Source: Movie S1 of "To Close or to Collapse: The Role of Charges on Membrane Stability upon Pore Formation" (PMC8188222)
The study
The authors make giant unilamellar vesicles (GUVs, cell-sized synthetic bilayer shells, no living cells) from neutral lipid (POPC) mixed with negatively charged lipid (POPG), open pores with an electric pulse or a detergent, and follow the membrane under the microscope.

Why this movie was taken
It shows one charged GUV, POPC:POPG 1:1, about 25 µm in diameter, exposed to a single DC pulse (3 kV/cm, 150 µs). It is viewed by phase contrast, with no fluorescent label. The vesicle holds sucrose and sits in glucose; this refractive index difference gives a dark interior and a bright halo. A visible pore would appear as a break in the halo, and mixing of the inside and outside sugars would lower the contrast. Single panel. The printed clock is in ms from the start of observation and runs from 0 to 492 ms, about 2 ms per frame; the pulse is given at 34 ms. No scale bar is visible in the frames checked.

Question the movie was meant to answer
How do the shape, membrane outline and contrast of a charged vesicle respond to a porating electric pulse over the following few hundred milliseconds?

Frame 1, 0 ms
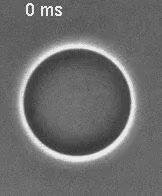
The vesicle is a single closed bilayer, only a few nanometres thick, in which neutral POPC and anionic POPG mix as a two-dimensional fluid around a sucrose solution. It has no cytoskeleton, proteins or repair machinery, so its response depends only on lipid mechanics, electrostatics and the fluid on either side. The bilayer lets water through slowly, largely retains sugars, and blocks ions well enough to act as a capacitor. The pulse should charge it most strongly at the two poles facing the electrodes. For this size and field, the fully charged estimate is several volts, well above the roughly 1 V at which bilayers generally porate. Membrane tension would then widen a pore, while the energy cost of its exposed edge would pull it closed. The experiment asks how a membrane rich in POPG settles that contest.

At 0 ms, 34 ms before the stated pulse time, the membrane is intact: the halo is unbroken and the sucrose-filled lumen is still darker than the glucose outside, most clearly near the rim (the paler centre is probably phase-contrast shading). The nearly circular, smooth outline shows no obvious undulations, suggesting little slack membrane, though tension cannot be measured from this frame.

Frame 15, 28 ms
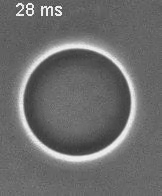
The vesicle is still at rest at 28 ms, 6 ms before the stated pulse time, and it did not visibly change over these 28 ms. The bilayer keeps the same smooth, nearly circular outline with an unbroken halo, and the lumen stays as dark against the surrounding glucose as before, so there is no sign of a visible pore or of the two sugars mixing. This steadiness gives a baseline: a membrane that is half POPG does not open optically resolvable pores or deform by itself on this timescale, so a sudden break, change of shape or loss of contrast after it could reasonably be attributed to the pulse. The baseline is short, however. It cannot exclude slow sugar leakage over seconds or nanometre-scale defects, which phase contrast would not resolve, and an unchanged outline does not tell us how tense the membrane is.

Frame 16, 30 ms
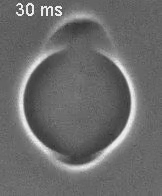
The vesicle has been abruptly breached at its upper pole while the opposite pole bulges outward, as expected where a field acts most strongly on the membrane. This onset precedes the stated 34 ms pulse, so the printed clock and the pulse time probably disagree by a few milliseconds, and the 28 ms frame was probably the last before the pulse.

At the upper pole, the halo is interrupted over roughly 6 µm (scaled from the stated diameter). Dark, sucrose-rich fluid bulges about as far beyond it, bounded by a fainter rim. This is probably lumen fluid escaping through a macropore, its rim marking the sucrose–glucose boundary, although phase contrast cannot exclude bulging membrane. The opposite pole moves out by only about 2 µm behind a bright, continuous edge over a broken trace of the former contour, so a second large pore there is unlikely, and motion during the exposure could contribute. The flanks remain intact, and most of the lumen keeps its contrast.

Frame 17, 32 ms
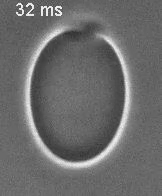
The vesicle is now drawn out along the axis joining its poles, while the membrane stays open at the upper one. Scaled from the stated diameter, it measures roughly 30 by 22 µm. Electric stress on the charged bilayer probably stretched it. The 150 µs pulse should be over, so this shape is probably a remnant that must relax through viscous flow and leakage.

The halo gap remains about 6 µm wide, with dark fluid slanting out through it into a fading rim. This favours sucrose escaping through a macropore and dispersing in the glucose, although an out-of-focus membrane remnant remains possible. Outflow should lower tension, leaving pore-edge energy to favour closure, but no closure is visible yet. The lumen still keeps most of its contrast.

The lower pole is smooth and continuous, so its earlier bulge was more likely membrane moving outward during the exposure, over a trace of the old contour, than a second large pore.

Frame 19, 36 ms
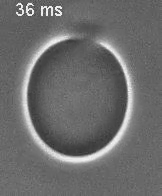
The breached vesicle is rounding up quickly while its upper-pole pore stays open. Over 4 ms the lower pole and pore rim draw inward and the flanks move out, taking it to about 27 by 23 µm. Its length-to-width ratio falls steadily from about 1.36 to 1.16, so most of the excess elongation decays in only a few milliseconds. This fits a shape no longer held by the field, probably pulled back by membrane tension against viscous drag. No fresh stretch appears at the printed 34 ms, supporting a pulse before the 30 ms frame.

The retreating pore rim leaves the dark material behind as a detached, fading patch, which strengthens its reading as expelled sucrose dispersing in glucose. Little new dark fluid follows, so outflow has probably slowed. The halo gap remains about 5–6 µm, narrowed slightly if at all: shape recovery is outpacing resealing. The lumen's contrast largely persists, so bulk sugar exchange is still limited.

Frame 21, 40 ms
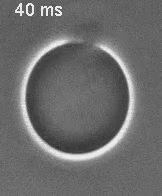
The vesicle has nearly finished rounding up, yet its membrane is still open at the upper pole. It now measures roughly 25.5 by 24 µm, and its length-to-width ratio has slipped from about 1.16 to 1.07. The excess elongation fell by just over half, much as it did over the previous 4 ms. That is close to exponential decay over about 5 ms, as expected if membrane tension is working against viscous drag with no field acting.

The bright halo segments remain about 6 µm apart, but a faint, tapering edge now reaches farther across from the left, leaving about 2.5 µm with no visible rim. This may be early pore closure, or a tilted pore edge or sugar mixing weakening the halo locally, so resealing is not established.

The expelled sucrose has faded further, and no fresh jet is visible, so remaining outflow is probably weak. The lumen beside the pore is pale, possibly from local glucose entry, while elsewhere most contrast persists.

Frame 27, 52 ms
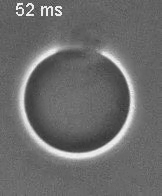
The vesicle has finished rounding up, but the breach at its upper pole is opening further rather than resealing. Its height fell to about 24 µm while its width rose slightly to about 24.5 µm, so the elongation is gone and the opened pole looks slightly flattened. Meanwhile the bright halo segments drew apart progressively from about 6 to 9 µm, mostly by fading on the left, and the stretch with no visible rim grew from about 2.5 to 3.5 µm. This weakens my earlier suggestion that the faint edge marked early closure; it may be a tilted or out-of-plane part of the pore rim.

Residual membrane tension is probably still outpulling edge tension, which closes pores. In other work, charged lipids such as POPG lower edge tension, which could explain this, but local sugar mixing could also erase halo. Dark fluid still lies just outside the gap, suggesting weak continued sucrose leakage, while most of the lumen keeps its contrast.

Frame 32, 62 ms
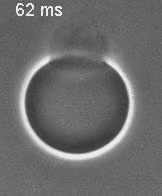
The vesicle's upper-pole pore is still widening, and sucrose is leaving through it more broadly than before. The bright halo segments retreat steadily on both sides, from about 9 to 12 µm apart. The pole drops by roughly 1 µm while the flanks and lower pole barely move. This flattening is about what losing a cap of that width from a sphere should give, so it favours real membrane opening over local sugar mixing merely erasing the halo.

Outside the gap, a faint dark cloud grows to nearly the full width of the opening, so my earlier description of outflow as weak probably understated it. The outflow should be relieving tension, yet closure does not take over, consistent with an edge tension too low to win. A faint arc now spans the gap; because the bright ends are separating, it is more likely the sucrose–glucose boundary or an out-of-plane rim than resealing. A pale band in the lumen beneath may be entering glucose or a rim-related optical effect; the rest of the lumen keeps its contrast.

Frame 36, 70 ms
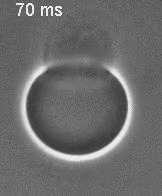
The vesicle is now losing its upper cap as the pore rim retreats down the membrane. The opening widens steadily from about 12 to 14 µm, and the rim drops about 2 µm relative to the lower pole. The body also narrows slightly, to about 24 µm.

Treating the remaining contour as part of a sphere, I estimate its visible membrane area fell roughly 10% in 8 ms, though the rim is only approximately located. Bilayers generally tolerate only a few percent stretch, so recoil of a taut membrane, which I invoked earlier, probably cannot explain this alone. Lipid is more likely leaving the smooth contour, perhaps into a thickened rim, fragments or fine tubules. Tubules have been seen in other work on bursting charged vesicles, but none is clearly resolved here.

The dark cloud broadens with the pore, so some of it is probably sucrose uncovered by the receding membrane, not a jet. The faint arc descends with the opening, favouring a sugar boundary or out-of-plane rim over resealing. The deeper lumen stays dark: membrane loss is outpacing sugar mixing.

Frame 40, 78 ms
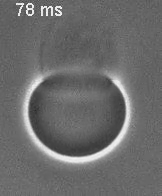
The vesicle is still coming apart from its opened pole, and the pore rim shows no sign of stalling. The opening widens from about 14 to 15.5 µm as the rim drops about 2 µm toward the lower pole. The body narrows from about 24 to 23 µm. By the same spherical estimate, the smooth membrane loses roughly another 12% of its area in 8 ms, slightly more than before, which strengthens the case that lipid is leaving this contour.

A fine dark line becomes clearer outside the left rim, about 7 µm long, and stays attached as the rim retreats. In a companion movie of a lipid-labelled vesicle of the same composition, the retreating rim leaves fine membrane tubules behind in just this place. The line is therefore probably shed lipid seen edge-on, although phase contrast alone cannot separate it from the edge of the uncovered sucrose column.

The pale band in the lumen descends with the rim at a nearly fixed distance, so it is more likely part of the circular rim seen obliquely than an advancing glucose front. The labelled vesicle's opening also appears as a tilted ring. The deeper lumen remains dark, so mixing still lags behind membrane loss.

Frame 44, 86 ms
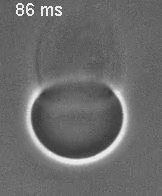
The vesicle keeps losing its open end, and the pore rim is still retreating steadily. The rim drops about another 2 µm toward the lower pole, while the body narrows from about 23 to 21.5 µm. The opening widens only slightly, to about 16 µm, but this does not mean retreat is stalling: the rim is nearing the equator of a shrinking body. By the spherical estimate, smooth membrane falls roughly another 15%, leaving little more than half its starting area. Edge tension apparently still cannot reverse the opening.

Outside the left rim, the dark line lengthens as the rim retreats and now curves inward at its far end, flanking a broad, dim dome. The line stays only about 1 µm wide and attached, whereas a free sucrose edge should blur by nearly 3 µm in 8 ms. That favours lipid shed along the rim's path, probably the tubules seen in the labelled companion vesicle, while the dim dome between is probably sucrose left behind by the receding membrane. The deeper lumen remains dark, so sugar mixing is still slower than the loss of its enclosure.

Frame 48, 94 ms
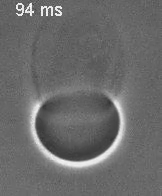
The vesicle keeps shedding smooth membrane from its open end, now with less than half its starting area left by the same spherical estimate (roughly another 20% lost in 8 ms). The rim drops about 2 µm relative to the lower pole and the body narrows from about 21.5 to 20 µm, while the opening stays near 16 µm wide. The intact lower pole also creeps about 0.7 µm away from the opening, probably because contraction drives fluid out of the open end and pushes the body the other way.

The line outside the left rim lengthens, and a fainter partner appears at the right, so together they flank the vacated lumen. Sucrose should diffuse about 4 µm in 16 ms, yet the older part of the line stays thin, which strengthens the case for shed lipid. The individual tubules that a labelled vesicle of this composition sheds are too fine to resolve here. The remaining lumen is still dark.

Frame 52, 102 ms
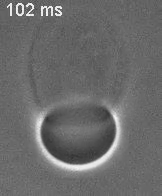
The vesicle is still shrinking through its open pole. The rim nears the lower pole by roughly another 2.5 µm while the body narrows steadily from about 20 to 17.5 µm. By the same spherical estimate, smooth membrane falls by almost another quarter, leaving slightly over a third of its starting area. The opening also narrows slightly, to about 15.5 µm, but this is not resealing: it stays near 85–90% of the body's width, so the remaining cup is shrinking almost in proportion as membrane leaves it.

That contraction must expel fluid. The lower pole's further shift of about 0.6 µm away from the opening fits the push I suggested. The older part of the left line also bows outward by about 0.5 µm, probably carried by the outflow. It stays thin and joined to the retreating rim, which still favours trailing lipid, while the right partner is fainter and more diffuse. The remaining lumen is still dark, so expulsion, rather than sugar mixing inside, dominates sucrose loss.

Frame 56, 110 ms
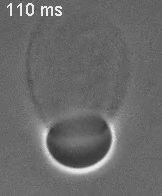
The vesicle is still consuming its own membrane at the open rim, and the pace hints at how. The rim comes about 2 µm nearer the lower pole and the body narrows from about 17.5 to 15.5 µm, taking over a quarter of the remaining smooth area and leaving about a quarter of the starting membrane. The absolute loss rose from about 150 to a little over 200 µm² per 8 ms while the opening widened, and is now starting to ease as it narrows. What has stayed constant since about 62 ms is the rim's speed through the membrane, roughly 0.5 µm/ms. A constant speed suggests a constant drive per length of rim, balanced by drag. Stored stretch should have run down by now, so a steady process at the rim, such as pulling flat bilayer into tubules, is a better guess.

The right partner line is now clearer, though broader than the left, and also meets the rim. Together they outline a space about 24 µm across, close to the original vesicle, as lipid left along the rim's path could; residual sucrose may still fill it. The lower pole moves another 0.8 µm, and the shrinking lumen stays dark.

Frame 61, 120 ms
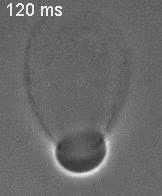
The vesicle has become a small open cup, and its rim is still feeding on the remaining membrane without slowing. The body narrows from about 15.5 to 12 µm as the cup gets roughly 2.5 µm shallower. By the same spherical estimate, it loses about 40% of its remaining smooth area, leaving about a seventh of the starting membrane. The absolute loss falls, to about 155 µm² per 8 ms, but only because the rim is shorter: it still sweeps through membrane at roughly 0.5 µm/ms. A speed that does not depend on how much vesicle is left again favours a steady edge process such as tubulation over release of stored stretch.

Small dark spots sharpen where the left and right lines meet the rim, possibly lipid gathering there. Both lines now funnel inward to the shrunken opening, as material shed along the rim's path would.

The pale band inside the cup fades as the opening narrows, but the lumen itself stays dark, so the remaining sucrose is still being expelled faster than glucose can mix in.

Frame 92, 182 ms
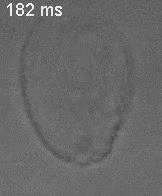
The vesicle has finished bursting: its pore has consumed the remaining smooth membrane, leaving no enclosed lumen. The cup shrinks to about 8 µm wide by 130 ms and to a small haloed nub by 140 ms; its halo collapses by about 144 ms, roughly 115 ms after the breach. The side lines then meet, or nearly meet, at the lower pole. The process apparently stopped because it ran out of smooth bilayer, with no resealing seen.

The lines stay only 1–2 µm thick, whereas free sucrose should spread about 5 µm in 30 ms. This strongly favours lipid. The grainy, kinked outline is about 25 µm wide and at least 33 µm long, longer than the original vesicle, so shed lipid was probably carried outward with the outflow while the lower pole moved the other way. In a labelled vesicle of this composition the remnant is a mass of fine tubules; here they are unresolved, but the outline is probably such a slack, leaky layer seen edge-on. It is also still spreading: just above the lower pole it widens by about 1 µm from 150 to 182 ms.

Above the last cup, a dark smear fades by about 154 ms, consistent with residual sucrose mixing into glucose. A compact dark patch then remains just inside the lower pole and sharpens rather than fading, so it is more probably gathered lipid, perhaps out of focus.

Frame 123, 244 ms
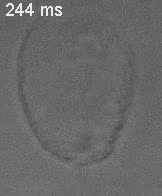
The burst vesicle's remnant is nearly static but still relaxing outward. Its flanks drift apart slowly over another 62 ms, from about 25 to 25.5 µm at the widest and from about 18.5 to 19 µm just above the lower pole, with no smooth haloed membrane re-forming. The spreading is slower than just after the burst, as expected of slack tubules loosening against viscous drag after the last outflow. The kink near the lower right pole persists, so no membrane tension appears to be pulling the outline smooth. Free sucrose should spread roughly 8 µm in this time, so a line still only 1–2 µm thick further supports lipid.

The dark patch above the lower pole is about 4 µm across and persists without fading, as gathered lipid would and residual sucrose would not. The inside otherwise matches the surroundings, consistent with largely complete sugar mixing.

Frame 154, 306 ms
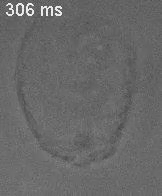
The burst vesicle's remnant is nearly static and loosening slowly. For another 62 ms its flanks creep apart by at most about 0.5 µm, to roughly 26 µm at the widest, and neither a smooth haloed membrane nor a dark lumen re-forms. With bulk sugar contrast gone and the field long off, little should remain to drive it beyond thermal motion and weak residual flow.

The upper left flank, among the first parts left behind by the retreating rim, loses about a third of its contrast. Shed tubules may be slowly loosening or drifting out of focus there. The lower line stays grainy and narrow, and the dark patch above the lower pole persists in place, both favouring lipid over free sucrose. A faint bright speck in the upper interior, present since the end of the burst, also holds its place and could be a small lipid fragment or vesicle, possibly tethered.

The lower-right kink looks shallower in some frames and sharper in others, so it is weaker evidence for absent tension than I suggested.

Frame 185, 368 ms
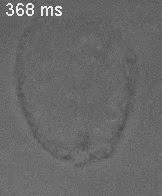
The burst vesicle's remnant is loosening slightly at its lower pole but is otherwise almost static. Over 62 ms it stays about 26 µm wide, with the lower flanks still easing apart by about half a micrometre and no smooth haloed membrane or dark lumen returning. The pole line becomes more uneven: a short slanting piece stands out just beyond the neighbouring segments, with a pale gap of a few micrometres above it. The lower-right bend, softer at first, stays angular from about 336 ms. A taut bilayer would pull such irregularities smooth, so this fits slack tubules shifting under thermal motion and weak flow, though small focus changes could contribute.

The dark patch stays in place with unchanged contrast, as gathered lipid would. The bright speck in the upper interior barely moves, so it is probably a real lipid particle, possibly tethered. The upper left flank remains fainter than it was at 244 ms, which fits lipid slowly spreading there, or a lasting drift out of focus.

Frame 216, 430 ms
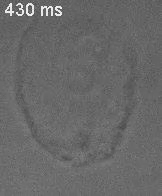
The burst vesicle's remnant is still loosening in place and shows no sign of recovery. Its slow outward spreading has nearly levelled off: it keeps its roughly 26 µm width, and just above the lower pole it settles near 20 µm. Neither a smooth haloed membrane nor a dark lumen returns.

The clearest change is again at the lower pole. The slanting piece gradually lines up with the segment to its right, forming one shallow strand whose free-looking end lies slightly outside the left segment's tip. The shift is about 1 µm at most, so thermal motion and weak residual flow could move slack tubules this far. The left flank's line is also fainter and slightly broader than in the first frames after the burst, as loosening lipid might be, though defocus could do the same.

The bright speck stays put, which fits lipid tethered to the remnant. The dark patch persists unchanged.

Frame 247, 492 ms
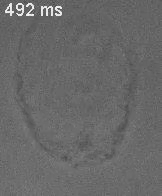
The burst vesicle ends the movie as a nearly static lipid remnant. Over this last 62 ms it stays about 26 µm wide and neither a smooth haloed membrane nor a dark lumen returns, more than 450 ms after the breach. In other work, macropores in neutral POPC vesicles reseal in about 50 ms, and 50% POPG lowers the pore edge tension from about 40 to 23 pN (PMC10919074). Without a neutral vesicle here, the movie alone cannot pin the failure to POPG, though that weaker closing force remains a good explanation.

The lower pole still looks loose. The shallow strand stays beyond the outline with its free-looking end in place, but it becomes fainter and patchier, as does the left flank, so shed lipid may still be slowly dispersing or leaving focus. The dark patch persists, fitting gathered lipid, and the bright speck holds its position to the end, which fits a tethered particle. A labelled vesicle of this composition ends as fine tubules, so the outline is probably tubular too, although none is resolved here.

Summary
The vesicle is a fluid POPC:POPG bilayer around sucrose, with no cytoskeleton or repair machinery, so its fate depends on membrane tension, pore-edge tension and viscous flow. It stays intact and nearly circular to 28 ms. At 30 ms the upper pole is breached over about 6 µm and sucrose escapes. At 32 ms the vesicle is stretched to about 30 by 22 µm, then rounds up by about 52 ms. The pore does not reseal: its width is similar to 40 ms, then reaches about 9 µm at 52 ms and 16 µm at 86 ms. The rim sweeps down the membrane at a steady 0.5 µm/ms or so while the shrinking cup stays dark, so smooth membrane is lost faster than sugars mix inside. By about 145 ms no smooth haloed membrane remains. The thin, uneven outline left behind is probably a layer of tubules, as in a labelled companion vesicle of the same composition. It spreads slowly, from about 24 to 26 µm at its widest, and does not recover by 492 ms. Low edge tension from POPG (about 23 pN at 50% against 40 pN in POPC; PMC10919074) probably explains the failure to close, but the movie does not measure it.

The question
The movie answers this clearly for this one vesicle. Its shape stretches briefly along the pole-to-pole axis and recovers within about 20 ms (32–52 ms), but its membrane outline does not. The halo gap opens at 30 ms, widens progressively (40–86 ms), and the retreating rim consumes the contour by about 145 ms. Lumen contrast persists in the shrinking cup, then disappears with it; from 182 to 492 ms only the remnant is left. The breach precedes the stated 34 ms pulse, so the clocks probably differ by a few milliseconds. Whether charge causes the bursting is not answered, because there is no neutral control or replicate here; in other work neutral POPC macropores reseal in about 50 ms (PMC10919074).

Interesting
1. The rim advances through the membrane at a nearly constant 0.5 µm/ms from about 62 to 126 ms, while the area lost per unit time rises and then falls with the rim's length. A steady process at the edge, such as tubulation, could drive this better than stored stretch. I am moderately sure; the estimate assumes a spherical cap. Faster imaging of a labelled membrane, with varied medium viscosity, would test it.

2. The retreating rim leaves a line 1–2 µm thick near the vesicle's original width, too persistent for free sucrose. I am fairly confident it is lipid, and the labelled companion vesicle makes tubules the likeliest form, though this movie resolves none. Confocal or super-resolution imaging of fluorescent lipid could show their size, and photobleaching recovery would test whether they stay continuous.

3. Only one pole clearly keeps a large pore, and its width changes little for about 10 ms before sustained opening. Field polarity may select the pole, and bursting may need a critical pore size: in another companion movie a vesicle of this composition kept a pore open for over 2 s without bursting. I am unsure from so few vesicles. Repeats with reversed polarity, graded pulses and different POPG fractions would test both.

